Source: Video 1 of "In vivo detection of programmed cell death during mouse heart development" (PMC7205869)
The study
The authors built mouse embryonic stem cells and a mouse line carrying a genetically encoded reporter of programmed cell death, and use it to study cell death in culture, in embryos and in the developing heart.

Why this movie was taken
It is part of testing the reporter in culture. Transgenic G4 mouse embryonic stem cells express secreted human Annexin V fused to YFP (sA5-YFP) under the ubiquitous CAG promoter. Annexin V binds phosphatidylserine exposed on the outer cell surface, in the presence of calcium. Unbound sA5-YFP can give background fluorescence. Death was induced with 40 µM 4-hydroxytamoxifen. A companion movie shows non-transgenic cells with commercial Annexin V-FITC. Single panel: YFP in green over transmitted light in grey; widefield fluorescence microscope, 20× air objective. One image every 5 min; the printed clock runs from 0 to about 5 h 45 min. Scale bar 20 µm.

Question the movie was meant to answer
After the death-inducing treatment, where and when does the green signal change, and what happens to the shape and position of labelled cells over time?

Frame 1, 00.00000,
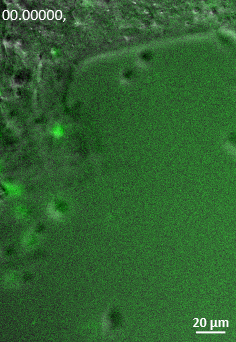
These are mouse embryonic stem cells, which grow as tightly packed colonies and make their own death sensor. The CAG promoter drives constant production of sA5-YFP, which the cells secrete into the medium around them. A living cell keeps phosphatidylserine on the inner face of its plasma membrane using ATP-dependent flippases, so the sensor finds little to bind. In apoptosis, caspases activate the scramblase Xkr8 while flippases are inactivated (PMC12592367); phosphatidylserine then reaches the outer face, and calcium-dependent binding concentrates YFP on that cell. A ruptured membrane would also admit the sensor, so labelling alone does not prove apoptosis. The experiment asks when cells become labelled under 40 µM 4-hydroxytamoxifen, a dose probably toxic in its own right.

At time zero most of the culture is unlabelled. The crowded cells along the top and left carry only weak signal, while the smooth, nearly cell-free area beside them glows diffusely. Unbound sensor filling the medium would do this, and the companion culture bathed in free Annexin V-FITC glows in the same way, although medium autofluorescence or uneven illumination could contribute. A few cell-sized bright patches at the colony's margin already stand out. They may be the background death common in stem-cell cultures or early drug effects; the clock does not say how long the drug had been present. Several isolated rounded bodies in the open area show no concentrated YFP, so rounding alone does not predict labelling.

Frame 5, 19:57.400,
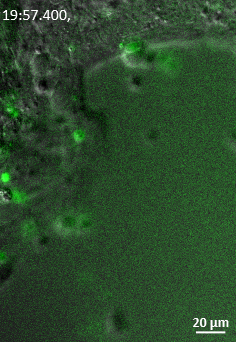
The dying cells at the colony margin hold sA5-YFP on their surface: the brightest one sharpens from a blurred patch into a ring by 5 min and keeps its label to 20 min. A rim around a darker centre fits Annexin V on exposed phosphatidylserine better than YFP filling a ruptured cell, although focus also changed. At roughly 8 µm across, this cell is probably already shrunken.

New label appears at the upper colony edge, as a small patch by 15 min and a bright cap beside a rounded, bulging body by 20 min. That cell may have begun exposing phosphatidylserine there, but dim labelled cells also drift through the open area between frames, so one may simply have settled.

The diffuse glow of the open medium meanwhile falls by about 40%. The companion culture with free Annexin V-FITC loses its glow too, so this is a medium-wide or imaging effect, not a response of the cells.

Most colony cells remain unlabelled. The left margin shifts about 10–15 µm outward, carrying labelled and unlabelled cells together, while more distant bodies barely move. This suggests colony spreading or passive sliding, not movement peculiar to dying cells.

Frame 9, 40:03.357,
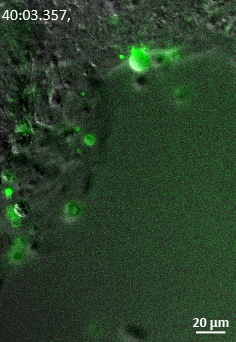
The cell bulging from the upper colony edge now appears to be dying in place. From 20 to 25 min sA5-YFP stays mostly as a cap, by 30–35 min it outlines much of the rounded body, and at 40 min the whole body, about 14 µm across, is bright. Its mean label roughly triples in these 20 min, while the glow of the medium drops to under half its starting level, so sensor is accumulating on this cell. This weakens the earlier idea of a settled floating cell. Scramblases are probably spreading phosphatidylserine over the surface, and the small labelled specks beside it may be blebs. The filled look at 40 min could also mean that the membrane has ruptured and let sensor in, which widefield cannot exclude.

The ringed cell at the left margin stays near 8 µm with a steady rim, so its membrane probably remains closed, although small labelled fragments now lie nearby. A granular, rounded cell stays unlabelled beside a labelled one, so the sensor is selective. One of two adjacent labelled bodies leaves the other and probably drifts away through the medium. Margin cells still shift together.

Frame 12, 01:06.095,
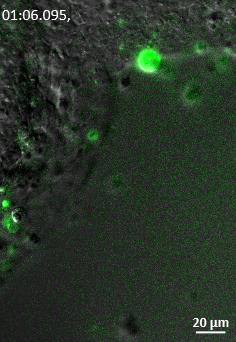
The dying cell at the upper colony edge changes from a blebbing body to a smooth one as it gathers still more sensor. At 40–45 min knobs carrying sA5-YFP project from it, and at 45 min it still shows a rim around a darker interior, which favours phosphatidylserine binding at the surface. By 55 min the knobs are mostly gone, and at about 1 h it is a smooth sphere that looks filled and roughly 16 µm across instead of 14 µm. By then the label is so bright that the display saturates, so glare can explain both the filled look and the apparent swelling; neither shows that the membrane has failed. The cell has at least not shrunk, as a compact apoptotic body would. Labelled specks beside it may be shed blebs. The medium's glow has meanwhile fallen to about a fifth of its starting level.

The ringed cell at the left margin stays near 8 µm with its rim, consistent with an intact, shrunken cell. The granular cell beside labelled neighbours remains unlabelled. Lower-margin cells now slide opposite to the upper cell, so the colony no longer shifts as one sheet. Dim bodies in the open area reposition between frames, probably drifting. Most colony cells remain unlabelled.

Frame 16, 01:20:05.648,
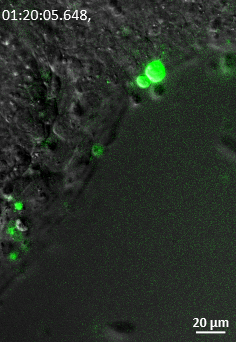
The dying cell at the upper colony edge is probably breaking into large pieces. Diffuse label gathers on its lower side by 1 h 10, rounds into a dim bulge by 1 h 15, and by 1 h 20 is a bright sphere of about 9–10 µm pressed against it. The main body remains about 15 µm across and its label has levelled off, so it has lost little volume that this glare-prone image could reveal. A neighbouring dying cell that became labelled or came into focus there is therefore nearly as likely. Both bodies still look filled, but they saturate the display, so membrane rupture can be neither shown nor excluded.

Unlabelled rounded bodies lie right beside this bright pair, so sensor is binding selectively. The medium's own glow has almost disappeared. The ringed cell stays near 8 µm and moves outward with the margin by roughly 10 µm. Lower-margin cells now shift outward too, while a compact labelled body among them brightens. The granular cell stays unlabelled.

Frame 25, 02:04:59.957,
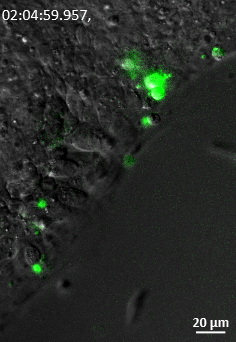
Death is now appearing in several separate cells rather than one. A rounded body beneath the bright pair, unlabelled at 1 h 20, shows weak sA5-YFP at 1 h 25; by 1 h 35 a bright patch sits on one side of a dark body there and stays one-sided, suggesting local phosphatidylserine exposure or a labelled fragment attached to it. That earlier unlabelled state may therefore have been a stage before exposure. A granular body at the far upper margin is also labelled from 1 h 30. Inside the colony, a refractile, unlabelled spot at 1 h 50–1 h 55 gains diffuse label beside it by 2 h and is overlaid by 2 h 05, as if that cell changed shape before exposing phosphatidylserine. A weaker haze elsewhere inside brightens only at 2 h and fades again, so it is not yet a convincing death.

The bright pair stays attached but grows irregular, with labelled specks around it, which supports fragmentation. The ringed cell's rim blurs, perhaps from defocus. It moves outward by about 22 µm and lower labelled bodies by 16–18 µm, probably carried by the advancing colony edge.

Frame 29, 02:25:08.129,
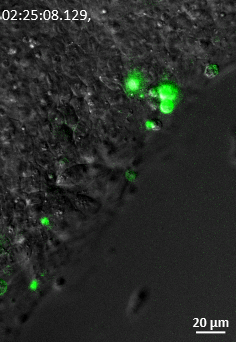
The cell inside the colony has now become strongly labelled. Its diffuse haze of sA5-YFP concentrates into a bright core by 2 h 15, about 9 µm across by 2 h 25 with a broad halo. After the earlier refractile stage, this fits rounding and condensation as phosphatidylserine is exposed, although the halo, probably light from out of focus, hides whether the membrane is still closed.

The bright pair loses its irregular projections by about 2 h 15 and resolves into two smooth, attached spheres, as if blebbing has largely finished. The patch beside the dark body remains one-sided 50 min after it appeared, whereas the first cell's cap spread within about 20 min; this now favours an attached fragment or small dying neighbour over early exposure by that body.

Labelled cells at the margin and inside shift outward together by about 10–14 µm while debris in the open area barely moves, so the colony's advance probably carries them. An outlined cell at the left was carried into view, so its death cannot be timed.

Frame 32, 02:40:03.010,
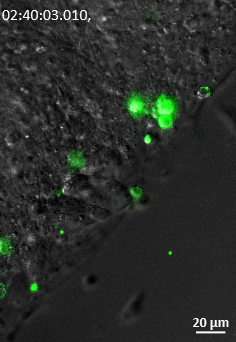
Another site inside the colony gathers sA5-YFP, near where a weak haze flickered at 2 h. Faint label surrounds a dark body at 2 h 30, fills a diffuse disc about 15–16 µm across by 2 h 35, and is brighter and nearer 12 µm by 2 h 40. This resembles the earlier internal cell's haze-to-core sequence and suggests rounding and shrinkage as phosphatidylserine is exposed, though a focus change could exaggerate the contraction. A first, very faint haze also appears farther from the edge at 2 h 40.

The bright pair persists, and its lower sphere now shows a rim, which favours surface binding there over filling through a ruptured membrane. The compact patch below it changes side relative to its refractile neighbour without spreading, further supporting an attached fragment or small dying cell. Faint label also appears beside the roughly 8 µm margin cell.

The internal labelled cells and the margin cell move outward about 12–15 µm, the pair about 9 µm, while the lowest labelled body barely moves. The colony is therefore probably deforming unevenly as it carries dying cells.

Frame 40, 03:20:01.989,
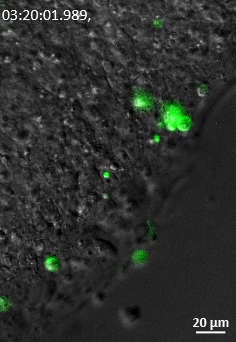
The recently labelled body inside the colony is probably a small dying fragment, not a whole cell rounding up. Its diffuse 12 µm disc becomes a sharp, bright body of about 8 µm by 2 h 45, 5 µm by 2 h 55 and 4 µm by 3 h 20. That is too small for an intact stem cell, so I now doubt my shrinkage reading at 2 h 40: it probably settled into focus, although condensation may contribute. The faint haze deeper inside likewise gathers into a dim, distinct body between 3 h 05 and 3 h 20, a third internal site of label.

The roughly 8 µm margin cell loses its clear rim and dims, while its faint companion brightens by 3 h 05 and separates to about 20 µm away, ending as a diffuse disc. The companion may be a second dying cell or a fragment. The bright pair now shows a third labelled lobe, fitting continued fragmentation or labelling of a neighbour.

The lower margin bulges outward about 25 µm. Labelled cells there travel 25–35 µm, against roughly 10 µm for the bright cluster, supporting passive transport by uneven colony spreading. The lowest labelled body disappears by 3 h, perhaps by detaching.

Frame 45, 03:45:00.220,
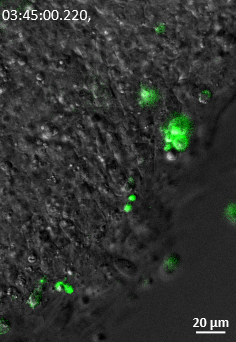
A rounded dying cell near the lower colony margin probably breaks apart abruptly. It stays about 10 µm across, coated with sA5-YFP, through 3 h 40; by 3 h 45 two irregular labelled lumps occupy its place. Fragmentation within 5 min fits late apoptotic disassembly, in which actomyosin contraction tears the cell into bodies, though membrane collapse is possible. A granular neighbour faintly outlined at 3 h 40 labels more strongly by 3 h 45, suggesting fresh phosphatidylserine exposure.

Inside the colony, a second small fragment brightens by 3 h 25 beside the 4 µm one. Their spacing drops from about 14 to 8 µm in that step, then varies between 7 and 10 µm, with an unlabelled refractile body between or beside them. They may be pieces of one corpse, but they are not steadily converging. The compact patch joins the bright cluster but leaves its refractile neighbour unlabelled.

The long-followed 8 µm margin cell can no longer be identified by 3 h 35. At that time a dark, rounded, unlabelled body has arrived at the outer edge beside the diffuse companion; by 3 h 40 a diffuse labelled disc lies about 30 µm away in the open area, so the companion has probably detached, while the rounded body stays and carries only faint label. Fragments travel about 23 µm but the upper internal cell only 5 µm, again indicating uneven colony spreading.

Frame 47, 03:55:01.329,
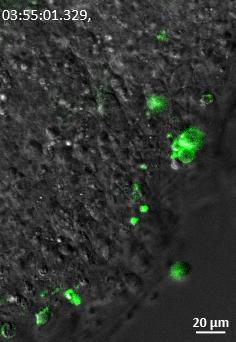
Death spreads to two sites near the colony's edge. The body beside the two compact fragments, only faintly labelled at 3 h 45, carries patchy sA5-YFP along its length by 3 h 55. Granular, uneven label on an irregular body suggests phosphatidylserine exposure on a cell already breaking up. At the outer edge, the body that was rounded and almost unlabelled at 3 h 35–3 h 40 nearly triples its label between 3 h 45 and 3 h 55 while remaining about 13–14 µm across. This steady rise fits a cell that rounded before exposing phosphatidylserine, although it lies out of focus and rupture is possible.

A separate small labelled body appears nearby at 3 h 50 and persists, probably a fragment. The two compact fragments move apart again, from about 7 to 11 µm, which weakens my suggestion that they come from one corpse. The two lumps near the lower margin stay together, so disassembly has not dispersed them, while their granular neighbour brightens further. The labelled body in the open medium is gone by 3 h 50, fitting drift of a detached corpse.

The cluster's refractile neighbour travels with it, still unlabelled. Labelled bodies near the edge move outward 8–11 µm, but the uppermost ones only 3–7 µm, consistent with uneven passive transport.

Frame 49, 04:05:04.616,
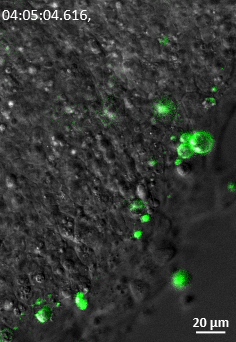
The dying cells of the bright cluster now look like closed, sA5-YFP-coated spheres rather than leaking ones. Their crowded mass rearranges and resolves by 4 h 05 into three attached bodies of about 16, 11 and 8 µm, plus a small fragment. Clear rims on the larger two favour phosphatidylserine binding at the surface, so the earlier filled look of the main body was probably partly defocus and glare, and my concern about rupture is weakened, though not excluded. The refractile neighbour still carries no label after travelling with them.

The patchily labelled body beside the two compact fragments changes from elongated to a rounder mass of about 10 µm, suggesting contraction or settling of the corpse. Near the lower margin, the two lumps draw together into one bilobed body, while their granular neighbour becomes brighter and more compact among labelled specks. Inside the colony, faint label surrounds a refractile spot, possibly an early or out-of-focus death.

Labelled bodies mostly move another 6–10 µm outward with the colony.

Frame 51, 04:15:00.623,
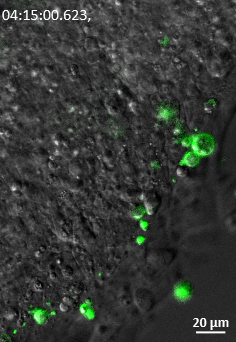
The dying cells remain assembled as corpses, with new sA5-YFP label mainly beside those already dying. The cluster's middle-sized sphere shifts about 6 µm around the largest and keeps its rim; the small fragment joins it as a pointed tail, while faint label appears on a granular body between the cluster and the internal labelled cell. That body may be newly exposing phosphatidylserine, or have caught shed fragments. The refractile neighbour stays unlabelled.

The patchy corpse beside the two compact fragments gains a clearer rim on one side, supporting surface binding, while a bulging cell against it carries no label. Near the lower margin, the bilobed body roughens but does not disperse; its granular neighbour becomes more filled.

The faint haze inside the colony weakens without forming a core, so my suggestion of an early death there loses support.

Most edge corpses move outward 4–9 µm, but the granular one shifts slightly inward, so carriage remains uneven. The small labelled body outside the colony slips out of view at the limit of the field. It had been moving at about the colony's own pace, so it is more likely lodged on the bottom or on flat cells than adrift in the medium.

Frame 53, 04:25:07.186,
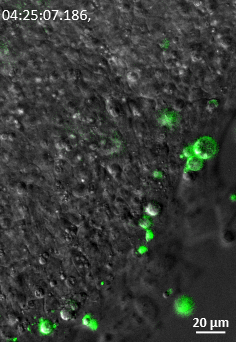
A cell at the colony edge next to the patchy corpse is probably starting to die. At 4 h 15 it was an elongated, unlabelled bulge; by 4 h 20 it has become a refractile sphere of about 10 µm, and by 4 h 25 faint sA5-YFP appears at its rim. Rounding before labelling fits detachment and shrinkage ahead of widespread phosphatidylserine exposure, although the rim signal is weak and could partly be stray light from its labelled neighbour.

The faint label between the cluster and the internal labelled cell is gone by 4 h 20, so passing fragments now seem likelier than new exposure there. The haze inside the colony returns as a weak arc around a granular body, so early death there remains possible. Near the lower margin, faint label appears beside a rounded, unlabelled cell. The small labelled body outside the colony is back in view at the field's limit, so it had not floated away.

Lower corpses shift outward 6–10 µm but the cluster only 2–3 µm, while its refractile neighbour stays unlabelled.

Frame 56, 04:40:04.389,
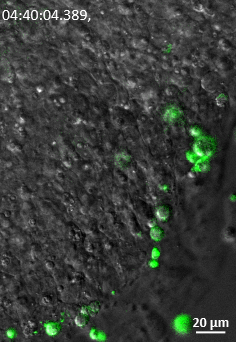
The rounded cell at the colony edge beside the patchy corpse now goes on to expose phosphatidylserine. It was an unlabelled sphere at 4 h 20; sA5-YFP stays faint at 4 h 30, then covers much of it by 4 h 35–4 h 40 while it remains about 10 µm across. The label persists when the cell stands clear of its neighbour, so stray light is now unlikely, and rounding preceded strong labelling by roughly 15 min. The patchy corpse itself becomes a smooth, evenly coated sphere, probably as its surface rounds up.

Inside the colony, the weak arc condenses into a dim disc of about 11 µm around a granular body, restoring support for a death there. At the lower margin, a rounded cell and its granular neighbour also gain label.

The bright cluster changes abruptly by 4 h 40: a labelled lobe appears above the largest sphere and the outlines roughen, through renewed fragmentation or rearrangement. Its refractile neighbour stays unlabelled. The compact fragments travel 12–13 µm, the cluster's largest sphere hardly at all.

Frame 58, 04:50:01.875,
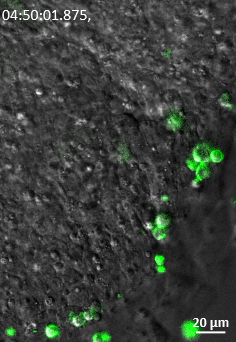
The dying cells of the bright cluster are rearranging more than breaking up. By 4 h 45 the roughened mass has resolved into smooth, sA5-YFP-coated spheres. The lobe above the largest sphere is gone, and a rimmed sphere of about 9 µm now lies on its outer side, touching it by 4 h 50. The lobe probably rolled around its neighbour, although a second body could have drifted in. This favours rearrangement over the renewed fragmentation I suggested at 4 h 40. The refractile neighbour stays unlabelled, though a labelled fragment touches it.

The recently labelled edge cell keeps its label at about 10 µm and is pressed against the patchy corpse by 4 h 45, their centres closing from about 14 to 9 µm. The corpse's coat becomes uneven again, so its smoothness was temporary.

Inside the colony, the dim disc loosens into a faint patch, leaving that death unconfirmed. The granular corpse at the upper margin, labelled since 1 h 30, brightens and turns irregular, and a separate labelled speck appears near it at 4 h 45; it is an old death changing shape, not a new one. The compact fragments move outward about 6 µm, the lowest corpses only 2–3 µm.

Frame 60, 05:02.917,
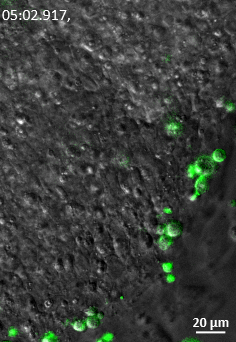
Death is reaching another cell at the colony edge, beside the patchy corpse and its recently labelled neighbour. A small refractile body pressed against that pair carried little label at 4 h 50; sA5-YFP surrounds it by 4 h 55, and by 5 h it is a dim labelled lobe in a group of three. It moves outward about 9 µm with the pair, so this is probably the same body exposing phosphatidylserine, although it could have picked up shed fragments.

The bright cluster's long-unlabelled refractile neighbour now appears labelled at the end of the fragment tail. It may finally be exposing phosphatidylserine, but overlap with the tail is equally possible.

Near the lower margin, two rounded cells beside the granular corpse gain clearer rims, supporting surface exposure. Inside the colony, the faint patch fades further, weakening the case for a death there.

The cluster's largest and lower spheres shift about 9–10 µm but its outer sphere under 2 µm, so the corpses slide around each other as the colony deforms.

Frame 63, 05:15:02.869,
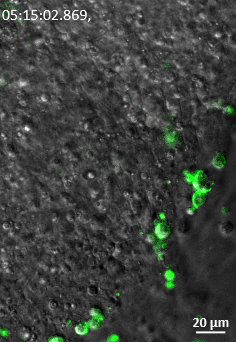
The largest sphere of the bright cluster probably collapses as its membrane fails. At 5 h 05 it is a smooth, sA5-YFP-coated ball about 15 µm across; by 5 h 10 it has shrunk to roughly 11–14 µm, with ragged label trailing from its outer side, and it stays that way at 5 h 15. Sudden deflation after long persistence as a closed sphere fits secondary necrosis, although expulsion of a large bleb or a turn in view could look similar. The outer sphere keeps its shape but separates from it, so it was a distinct body.

The cluster's refractile neighbour is clearly unlabelled beyond the fragment tail, so the label I assigned it at 5 h was probably overlap. In the edge group, one corpse brightens on one side while the lower one elongates and gains a small lobe, perhaps a bleb. The small third body remains only weakly labelled, weakening my case for its death.

The cluster moves about 11 µm along the margin, but the edge group's brighter corpse slides about 8 µm inward.

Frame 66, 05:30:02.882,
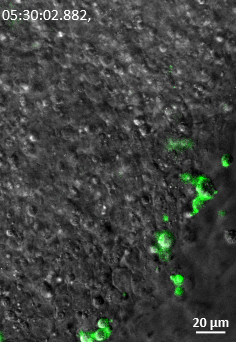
The remaining round corpses of the bright cluster now lose their shape, as the largest did earlier. The separate outer sphere keeps a clear sA5-YFP rim at about 9–10 µm through 5 h 20, then abruptly becomes an irregular, brighter body of about 6–7 µm by 5 h 25; at 5 h 30 strong label caps one side of a darker part. The attached lower sphere loses its rim and flattens into a ragged strip. Late membrane failure could explain both, though a turning corpse could look similar. The refractile neighbour remains unlabelled.

In the edge group, the lower corpse's small lobe is gone by 5 h 25 and its body rounds again, so it was probably a bleb or attached fragment. The upper compact fragment gains a small knob. Inside the colony, diffuse label stretches into a faint band about 19 µm long, perhaps debris spread between moving cells or defocus.

Edge corpses move outward roughly 5–9 µm, while most colony cells stay unlabelled.

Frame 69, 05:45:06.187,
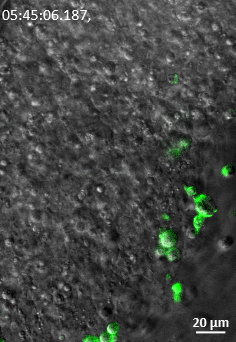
The edge group's dying cells have settled into round, sA5-YFP-coated corpses. The lower one, granular and blurred until 5 h 35, shows a clear outline at 5 h 40 and is a sphere of about 10 µm by 5 h 45. The small third body gains label around its outline, which revives the case that it too exposes phosphatidylserine, though shed fragments could coat it.

In the bright cluster, the lower strip regains a rimmed, rounded outline by 5 h 40, so turning or compression now seems likelier than the membrane failure I suggested. The largest corpse stays ragged, so its collapse looks lasting. Their refractile neighbour travels with them about 12 µm and remains unlabelled apart from the contact point.

Deep in the colony, label marks one side of a small rounded body. It lies on the path of the faint internal site present since 2 h 40, which had dimmed almost to nothing by 5 h 20, so an old corpse coming back into focus is likelier than a new death. The faint band splits into two patches without forming a core.

At the movie's end, most cells are unlabelled, and labelled corpses are concentrated at the advancing edge.

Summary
The stem cells secrete sA5-YFP, which binds phosphatidylserine. Living cells keep this lipid on the inner membrane face; dying cells expose it, so sensor concentrates on them, although a ruptured membrane would also admit it. At time zero a few margin bodies were already labelled and the medium glowed; that glow fell almost to nothing by about 1 h 20, while labelled cells grew brighter. From 15 to 40 min an upper-edge cell went from a labelled cap to whole-body label, then carried blebs and, by 1 h 20, an attached sphere. Further bodies became labelled singly from about 1 h 25, including at least three sites inside the colony between 2 h and 3 h 20. A rounded lower-margin cell broke into two lumps at 3 h 45, as a rounded, nearly unlabelled outer-edge body began filling with label. Another edge cell rounded at 4 h 20 and labelled strongly by 4 h 35–4 h 40. The bright cluster persisted for hours until its largest sphere lost its shape at 5 h 10. Meanwhile the colony advanced across the open area, carrying corpses outward. Most cells remained unlabelled at 5 h 45.

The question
The movie answers this partly. Diffuse signal falls everywhere over the first 80 min; the companion with free Annexin V-FITC shows a similar fall, so it reports medium or imaging, not death. Concentrated label rises in scattered single cells, mostly at or near the advancing margin and occasionally inside, from 15–20 min to about 5 h (compare 0, 2 h 05, 3 h 55 and 4 h 40). The brightly labelled area is largest near 4 h 50, then falls by about half, partly because corpses leave the field. Labelled cells round, bleb or fragment (40 min–1 h 20, 3 h 45), persist as rimmed spheres (4 h 05) and sometimes become ragged (5 h 10). Their displacement looks largely passive: from 1 h 35 to the end the bright cluster travels about 100 µm and unlabelled interior cells about 85 µm the same way, though corpses also slide around one another. Drug causation is not shown: some label is present at clock zero, the time of drug addition is not given, and no untreated culture appears. The companion received the same treatment and also labels rounded margin cells first, so rims and margin bias are not peculiar to the secreted sensor. Focus changes, saturation of the brightest cells and the lack of a membrane-integrity dye leave apoptosis and necrosis unresolved.

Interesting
A refractile body touching the bright cluster stayed essentially unlabelled for hours, despite labelled fragments against it. Corpse contact may therefore not transfer label or trigger exposure. I am fairly sure it is unlabelled, but unsure it is alive; a viability dye plus a caspase-3 reporter would test this.

One edge cell rounded about 15 min before strong labelling, and an outer-edge body was round and nearly unlabelled at 3 h 35–3 h 40 before its label rose about tenfold by 4 h 30. Cytoskeletal contraction or detachment may precede widespread phosphatidylserine exposure. Confidence is moderate, because the second body arrived already rounded and out of focus; many cells could be timed with confocal imaging, a caspase reporter and ROCK inhibition.

Corpses persisted at the advancing edge, and I saw no clear engulfment. In mouse blastocysts neighbouring cells do engulf apoptotic cells, and surface phosphatidylserine is detected far less often than DNA fragmentation (PMC8085119), so deaths inside this colony could be undercounted. Neighbours may clear corpses slowly, or colony spreading may push them outward; margin cells may also be more drug-sensitive, more accessible to sensor or simply easier to see. Confidence is high for persistence, low for cause. Three-dimensional imaging with a pH-sensitive engulfment reporter, alongside untreated colonies, would separate these. Adding propidium iodide would test whether the late 5 h 10 collapse is secondary necrosis.

